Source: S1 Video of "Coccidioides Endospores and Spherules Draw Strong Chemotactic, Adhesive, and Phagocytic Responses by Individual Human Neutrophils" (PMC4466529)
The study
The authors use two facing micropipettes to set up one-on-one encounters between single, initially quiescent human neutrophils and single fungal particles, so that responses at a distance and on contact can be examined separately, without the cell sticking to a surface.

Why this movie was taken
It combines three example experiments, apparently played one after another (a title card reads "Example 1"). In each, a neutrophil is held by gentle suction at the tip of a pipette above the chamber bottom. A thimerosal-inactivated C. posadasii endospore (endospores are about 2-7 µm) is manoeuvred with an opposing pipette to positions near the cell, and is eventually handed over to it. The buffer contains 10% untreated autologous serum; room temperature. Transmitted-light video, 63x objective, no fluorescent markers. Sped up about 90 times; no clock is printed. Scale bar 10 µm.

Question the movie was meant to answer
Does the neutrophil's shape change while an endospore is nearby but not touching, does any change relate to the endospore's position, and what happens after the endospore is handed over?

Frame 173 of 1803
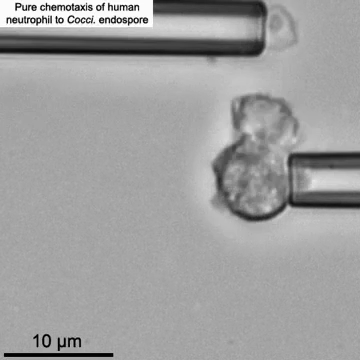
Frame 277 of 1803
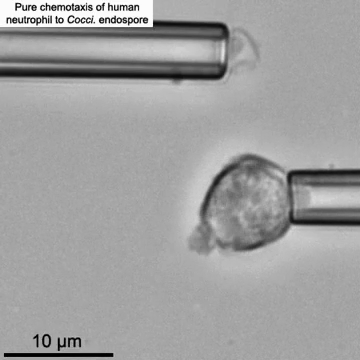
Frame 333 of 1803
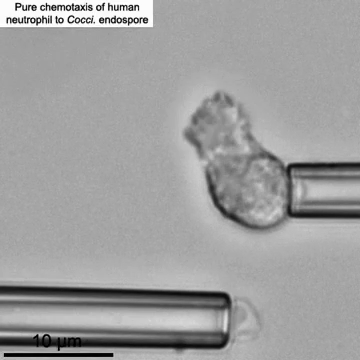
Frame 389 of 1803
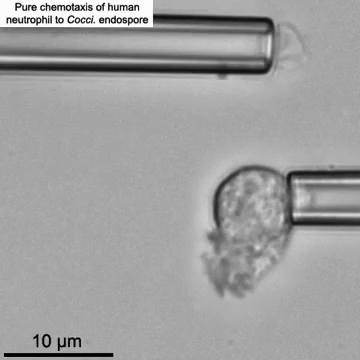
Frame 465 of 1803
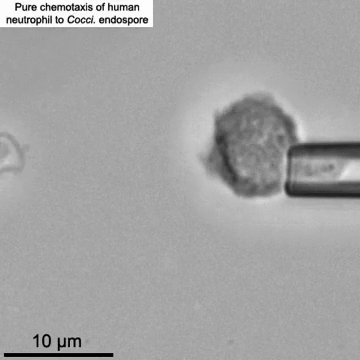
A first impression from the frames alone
The aspirated tongue shortens and lengthens with each front, as if reporting a whole-cell tension cycle. Seen: the tongue is nearly absent or short while a long pseudopod is out (309, 333), clearly longer when the cell is between fronts (361), short again with the next front (389), then long as that front is replaced and lost (412, about 5 µm by 463). In the second cell it is almost absent with large fronts (853, 926, 978) and reappears once the cell has lost its chemotactic front and is engulfing (1029, 1081). The short-long-short sequence across one reversal is harder to explain by a single drift of suction. Inference: front extension raises cortical and membrane tension across the cell, and reversal passes through a soft, low-tension state that could let a new front start elsewhere. Counterexample: the third cell keeps a tongue of about 2 µm with a front of about 4 µm (1441), so the link may need a large front. Known from other work: protrusion can raise membrane tension in neutrophil-like cells and inhibit rival fronts.

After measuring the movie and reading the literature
Aspirated tongue lengthens as one cell's front collapses
In 1 of 3 pipette-held neutrophils, the part of the cell sucked into the holding pipette was short when a pseudopod was out and long around its collapse, but suction was probably being adjusted by hand, so whether this reports cell tension is untested.

The test that would decide the claim, suction pressure alongside tongue length, could not be run: no pressure trace is published for this movie. Cause is therefore untested.

A neutrophil held by suction has a tongue of cell drawn into the pipette. Its length depends on suction and on how tense the cell surface is. The first reader saw the tongue shorten with each pseudopod and lengthen between them, and read this as a whole-cell tension cycle.

The pattern is clear in 1 of 3 cells. In the first, the tongue was 0.4-0.7 µm with a long front (309-321), 3.4 at the reversal (361), 1.5 with the next front (381), 3.4 at the next reversal (405-413), 1.7 with a front the reader passed over (429) and about 4.4 at 465. Over frames 61-565 tongue and front area correlate at -0.59, and -0.62 with the tongue 12-24 s later; frames before the reader's window give about -0.6. All five front minima were followed by a longer tongue than all six maxima, though this comparison favours separation by design. Other measures are weaker: growth rate -0.13, total area -0.26, and the detrended zero-lag relation in the reader's window has p=0.067.

The other two cells do not support it well. In the second, the tongue stays at the floor through reversals, with no separation between 4 minima and 4 maxima. After handover it comes and goes, and leads rather than trails. In the third, raw correlation is -0.06; only a lagged, detrended one (-0.60) agrees, and values after minima and maxima overlap.

Nor is the tongue specific to fronts. In S3, a round cell without a front shows it wandering by about 2 µm. A 2013 paper with the same assay says suction was continually adjusted to keep the projection roughly constant. The source recorded pressure and projection; its phagocytosis tension traces rise in steps. Tongue length is thus probably what is left over from hand adjustment, mixed with real tension change. Suction changes tied to target moves could alone explain it.

Whether a soft state permits a new front is open. The tongue peaks when the new front is already visible (361, 405-413), but began to lengthen earlier in one reversal (381-397), as the old front retracted.

That protrusion raises tension is established in neutrophil-like cells. The source plots tension only for phagocytosis. What remains is one cell's suggestive trace.

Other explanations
1. Suction changes alone, locked to target relocations (about 30%). For; S3 wandering without fronts; cell 2 without a cycle. Against: cell 1's consistent phase. Not excluded: relocation and reversal are tied by protocol.
2. True tension cycle at constant suction, as the reader wrote (about 10%). For: cell 1. Against: a check, cell 2, weak cell 3, S3. No pressure trace.
3. Focus, tilt, pipette movement or measurement error (about 10%). For: refocusing and repositioning; known tracking and segmentation failures. Against: the tip is seen directly at 309, 361, 389, 413, 465 and moves over several samples.
4. Volume taken up by the pseudopod: minor, not separately tested.
Soft state that permits the next front: untested. The tongue peaks at or after front minima, with a new front already visible at 361 and 405-413, which speaks against softness coming first. But it starts lengthening earlier, from 381 to 397, while the old front is still retracting, which fits it. Front onset was not measured.

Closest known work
Nearest opened: PMC3551912. Same: dual-micropipette chemotaxis, pseudopod retraction and reformation on relocation, suction adjusted to hold the projection for Laplace tension. Differs: zymosan target; no tension-front relation in passages read.
PMC4466529, source (opened): tension and area in phagocytosis, not chemotaxis.
PMC4900667 (opened in part): protrusion raises membrane tension, limiting secondary fronts; AFM tethers.
PMC13279283 (opened in part): Rac protrusions raise membrane tension globally; optogenetic HL-60.
PMC10553818, PMC5305267: abstracts only.
Herant 2005 and Zhelev 1996 are cited in PMC3551912 but were not opened and may already contain the relation.
Left as new: only the tongue-front relation over repeated reversals in 1 cell.

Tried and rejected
Two segmentations were discarded: halo and pipette leakage, then scale-bar interference. A first mouth finder was replaced. First S3 tracking lost the mouth; the rerun was checked on crops, and isolated spikes and post-contact values are not trusted. S2 kymograph has no chemotactic fronts to correlate. Growth rate against front area: -0.13 in cell 1, -0.49 in cell 3, unstable in cell 2 (-0.33 to +0.17). My earlier statement that softening does not precede a new front was too strong and is withdrawn.

